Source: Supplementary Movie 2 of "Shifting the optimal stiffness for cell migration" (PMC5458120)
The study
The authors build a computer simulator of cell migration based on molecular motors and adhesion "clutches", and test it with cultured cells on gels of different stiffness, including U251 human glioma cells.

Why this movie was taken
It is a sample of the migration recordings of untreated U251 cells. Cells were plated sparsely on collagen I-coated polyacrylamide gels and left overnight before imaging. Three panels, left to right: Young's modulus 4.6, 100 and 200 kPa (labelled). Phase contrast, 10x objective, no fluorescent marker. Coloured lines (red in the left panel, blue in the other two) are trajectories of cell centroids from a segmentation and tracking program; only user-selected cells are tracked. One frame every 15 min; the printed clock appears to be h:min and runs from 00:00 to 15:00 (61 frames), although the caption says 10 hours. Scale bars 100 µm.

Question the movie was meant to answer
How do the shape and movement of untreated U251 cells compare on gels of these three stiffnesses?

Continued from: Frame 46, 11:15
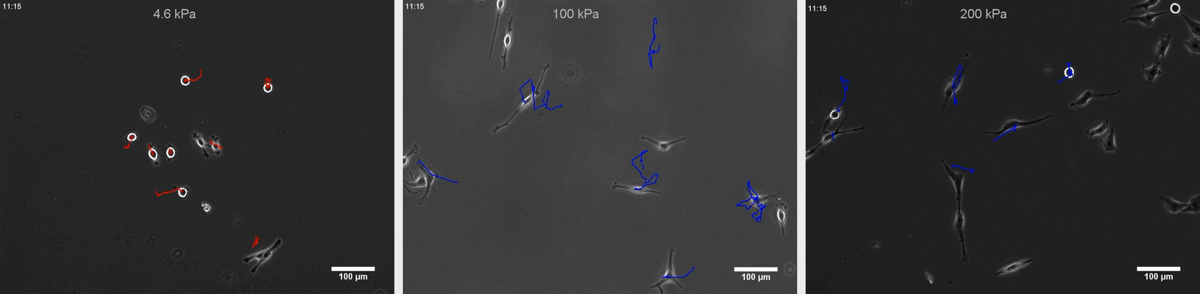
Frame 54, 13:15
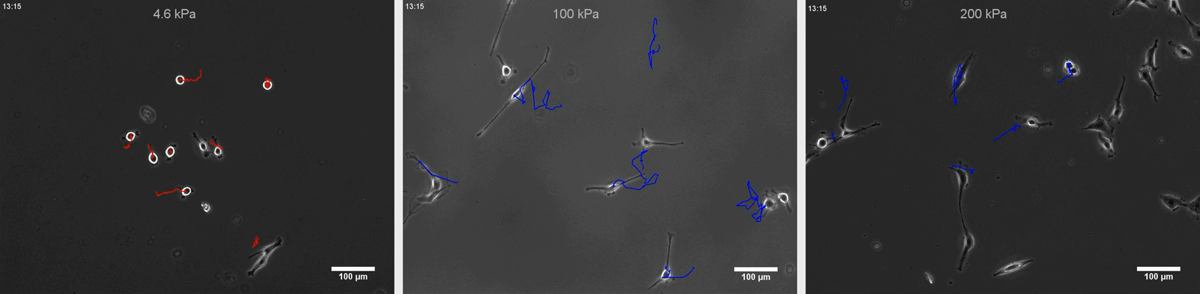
Division and crawling proceed side by side at 200 kPa. The tracked sphere is two-lobed by 12:00, confirming mitosis, and the top-edge sphere follows by 12:15. The tracked cell's daughters are still round and touching at 13:15, so respreading can be slow even on this gel. Nearby, one of the separated sisters loses its rear end by 11:30 and its body rounds partly and moves about 45 µm in the first 45 min, then more slowly, while its long process stays anchored. That process later swings and extends, so the body ends up on the opposite side from the growing tip. In the lower pair, the crawling daughter's body slides roughly another 50 µm while its free end gains only about 20 µm, so the body catches up with its front as the strand to its sister thins.

At 100 kPa, the originally longest cell stretches from roughly 190 to 260 µm while its body shifts only about 25 µm: opposed ends advance without release. Above it, another cell recoils into a sphere by 12:15.

At 4.6 kPa, single cells stay compact and shift by about 10 µm or less, while both daughter pairs remain spread.

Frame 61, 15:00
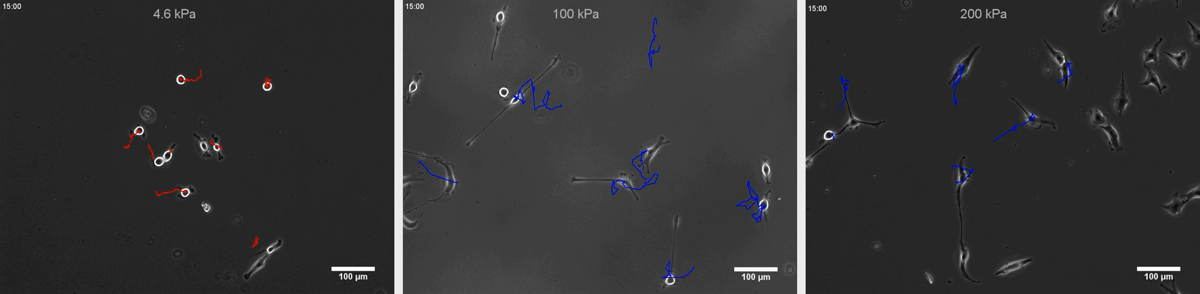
At 100 kPa, the central cells rebuild their polarity by changing which arms hold. The upper one lengthens its top arm and a new lower one until 14:00, then withdraws its top and side arms. By 15:00 it is a spindle with a forked end, its body displaced about 25 µm. Its neighbour loses a long process by 14:00 and grows a replacement. Its opposite tip advances about 30 µm while the body moves a similar distance the other way, so protrusion and travel can oppose each other. At the right edge, a sphere re-elongates by 15:00 without dividing.

At 200 kPa, the round daughters spread between 13:30 and 14:30, completing their delayed recovery. The strand between the lower sisters breaks by 13:45, and their processes meet again by 14:45.

At 4.6 kPa, two compact cells creep about 20–25 µm each, one of them coming into contact with its neighbour; most others barely move. One daughter of the lowest pair starts to round again.

Overall, stiff gels sustain elongated, multipolar cells. Printed tracks look longest at 100 kPa, consistent with an intermediate optimum, but at 200 kPa the farthest-travelling daughter was never tracked. Few selected cells, tracking errors, recoil and division further limit that conclusion.

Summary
U251 cells move when actin-driven protrusions gain adhesion at one end and myosin-driven contraction overcomes adhesion at the other. When both ends hold, they stretch without travelling.

At 00:00 the 4.6 kPa cells had round bodies with at most short protrusions, while the stiffer gels carried spindles and multi-armed cells. At 100 kPa, arm loss and recoil moved bodies repeatedly (00:45, 02:30), and cells respread within 15–30 min (03:00). At 200 kPa, many cells stayed anchored at both ends, but some escaped: the middle spindle moved about 60 µm by 07:30, and one daughter ended about 200 µm from where its mother divided at 07:00.

Cells divided on every gel: at 200 kPa (03:15, 04:30, 07:00, 09:15, 12:00), at 100 kPa (05:30) and at 4.6 kPa, where the two best-spread cells rounded at 02:30 and cleaved at about 03:30. Cleavage usually came 45–90 min after full rounding, whatever the stiffness. Recovery differed: most daughters on stiff gels spread within about 30–75 min, but both 4.6 kPa pairs took about four to six hours to span 80 µm. Most other 4.6 kPa cells stayed compact, and four moved a net 40–70 µm in 15 h.

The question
The movie answers partly. Shape is clear: cells are mostly round at 4.6 kPa and mostly elongated or multipolar at 100 and 200 kPa (00:00, 02:00, 15:00). The spread cells late at 4.6 kPa are daughter pairs (09:45, 15:00). Another recording from this paper shows a well-spread, three-armed U251 cell on a 4.6 kPa gel, so rounding there is not absolute.

For movement, printed tracks are longest and most winding at 100 kPa and short at 4.6 kPa. Net body displacement does not rank 100 above 200 kPa: surviving cells end roughly 25–110 µm from their start at 100 kPa, and about 25–110 µm at 200 kPa, with the untracked daughter near 200 µm. Several 200 kPa tracks stop updating for hours, and some jump from mother to daughter. Other work describes earlier measurements in which U251 migration was fastest on 100 kPa gels (PMC6345402); these frames are compatible with that but do not establish it. They measure neither traction nor clutch engagement, so the mechanism remains inferred.

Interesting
1. Daughters respread several times more slowly at 4.6 kPa than on most occasions on stiff gels, although one 200 kPa pair also needed about two hours (12:00 to 14:15). Weak clutch engagement could limit recovery. In dermal fibroblasts, soft gels prolong the bridge between daughters (PMC4571092). Confident of the timings, unsure of the cause, with only two soft-gel pairs. Test: label chromatin and paxillin, and time respreading in many divisions per stiffness and collagen density.

2. At 4.6 kPa the two most spread cells were the ones that divided, and their daughters became the most spread later. Adhesive ability may run in lineages, or spreading may accompany cell-cycle progress. Sure of the lineage, speculative about the cause. Test: follow several generations with a cell-cycle reporter, and stain integrins and fibronectin.

3. Some 4.6 kPa cells creep in a steady direction while compact; neighbours move in different directions, which argues against drift. This could be low-adhesion, bleb-based or short-protrusion crawling. Moderately sure of the movement, unsure of the mechanism. Test: image actin and adhesions at high magnification, with myosin or Arp2/3 inhibition.

